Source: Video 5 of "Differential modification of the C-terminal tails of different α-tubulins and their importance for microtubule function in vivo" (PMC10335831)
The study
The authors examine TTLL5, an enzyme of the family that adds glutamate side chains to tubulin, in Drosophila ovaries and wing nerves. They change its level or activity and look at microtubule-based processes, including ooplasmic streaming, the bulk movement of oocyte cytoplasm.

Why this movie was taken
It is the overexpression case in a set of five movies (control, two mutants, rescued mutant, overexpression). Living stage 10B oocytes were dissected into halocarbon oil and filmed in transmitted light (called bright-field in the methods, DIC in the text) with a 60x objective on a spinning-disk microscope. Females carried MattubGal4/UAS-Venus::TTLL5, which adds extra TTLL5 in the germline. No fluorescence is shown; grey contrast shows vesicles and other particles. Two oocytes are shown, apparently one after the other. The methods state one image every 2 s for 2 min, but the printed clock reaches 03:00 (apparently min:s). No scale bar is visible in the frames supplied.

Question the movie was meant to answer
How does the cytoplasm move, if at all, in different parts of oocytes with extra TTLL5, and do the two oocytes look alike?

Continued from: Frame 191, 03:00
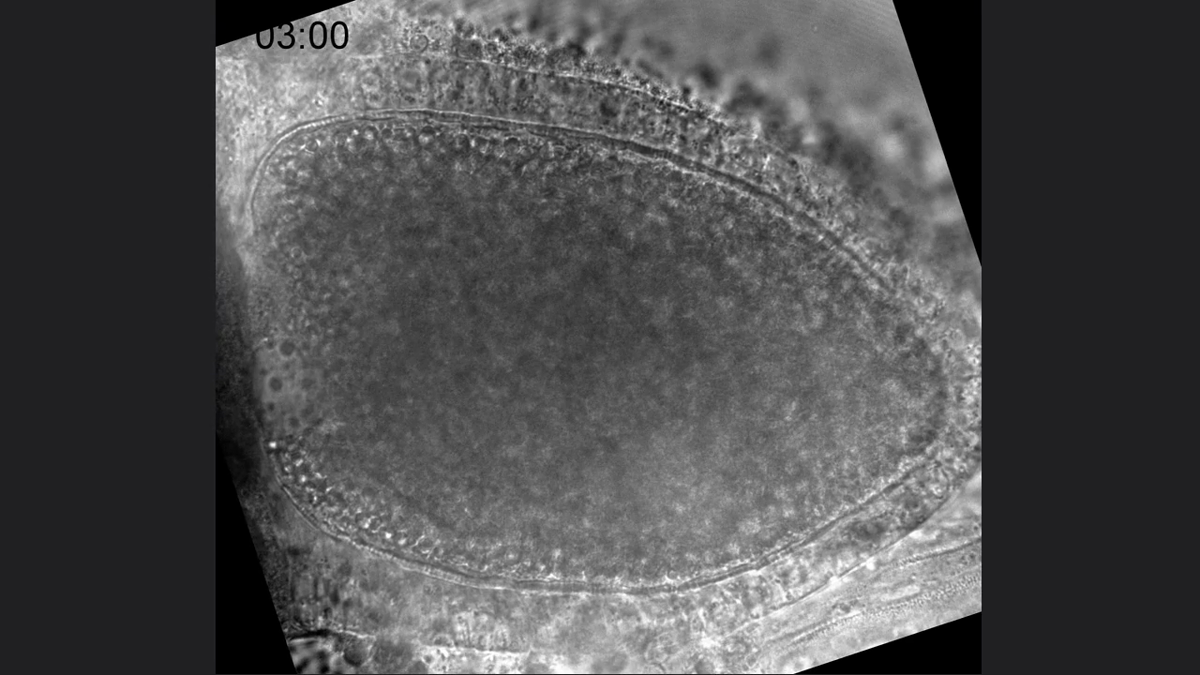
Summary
In the stage 10B *Drosophila* oocyte, vesicles, yolk and lipid granules are carried with the ooplasm, so they act as flow tracers. In wild type, kinesin-1 drives this flow by hauling cargo along microtubules and sliding microtubules (PMC7112953). TTLL5 adds glutamates to tubulin tails, where it could alter motor engagement, but microtubules, motors and glutamylation are all invisible here.

The first oocyte, with extra TTLL5, streamed from 0:00 to 3:00 in a single loop spanning the cell: posteriorly along one lateral side, around the posterior, and back along the other. Flow peaked just inside the lateral cortex at about 12% of the oocyte's length per minute and nearly stopped at the hub. The second oocyte (clock restarted) also streamed through 03:00, but in two parts: an anterior vortex at about 2-3% of its length per minute and a weaker posterior circulation of opposite sense. In both, the vesicle row under the lateral cortex hardly moved. Stable outlines argue against whole-chamber drift or obvious swelling from nurse cell dumping.

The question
The movie answers this well for motion and poorly for cause. Both oocytes with extra TTLL5 keep their interior ooplasm moving in an ordered, steady way beneath nearly still cortical layers, but they do not look alike: the first has one fast cell-wide loop, the second slow paired circulations. In the companion control movie both oocytes show broad, coherent circulation, with fast regions at roughly 7-13% of oocyte length per minute, so the first oocyte moves like a control and the second is slower. In the movie of the TTLL5MiEx/- mutant, motion is weak and patchy, at speeds close to the second oocyte's. Extra TTLL5 therefore does not prevent normal-looking streaming, but two oocytes per genotype cannot show whether it speeds, slows or destabilises it. Speeds are in-plane values at one focal depth; precise stage and depth could explain much of the difference.

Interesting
The second oocyte's paired circulations recall the smaller vortices that precede the cell-spanning one in wild type (PMC7616086). It may be slightly younger, or still hold some of the actin mesh that disappears at stage 10B as fast streaming begins (PMC2034408). The pattern is clear, its cause a guess. Filming one oocyte for an hour with labelled actin and microtubules would show whether the two circulations merge.

A narrow dark streak inside the second oocyte's anterior-lateral vesicle band, clear by 02:24 and still there at 03:00, lies where nearly still cortical ooplasm meets moving interior. I am fairly confident that it marks a shear boundary, not of what it is made of. Labelled microtubules and actin would show whether a cortical bed ends there.

The large round bodies at the second oocyte's anterior face shift by less than 1% of its length in three minutes. They may be tethered, sit in stagnant fluid, or lie outside the ooplasm. Membrane and lipid dyes with z-stacks would locate them; actin or microtubule disruption would test tethering.

The first oocyte's darker centre coincides with the hub of its loop, where flow is slowest, so its contents may exchange slowly, or thickness may shade it. Photoconverting a patch of ooplasmic protein at the hub and following its spread would separate these.

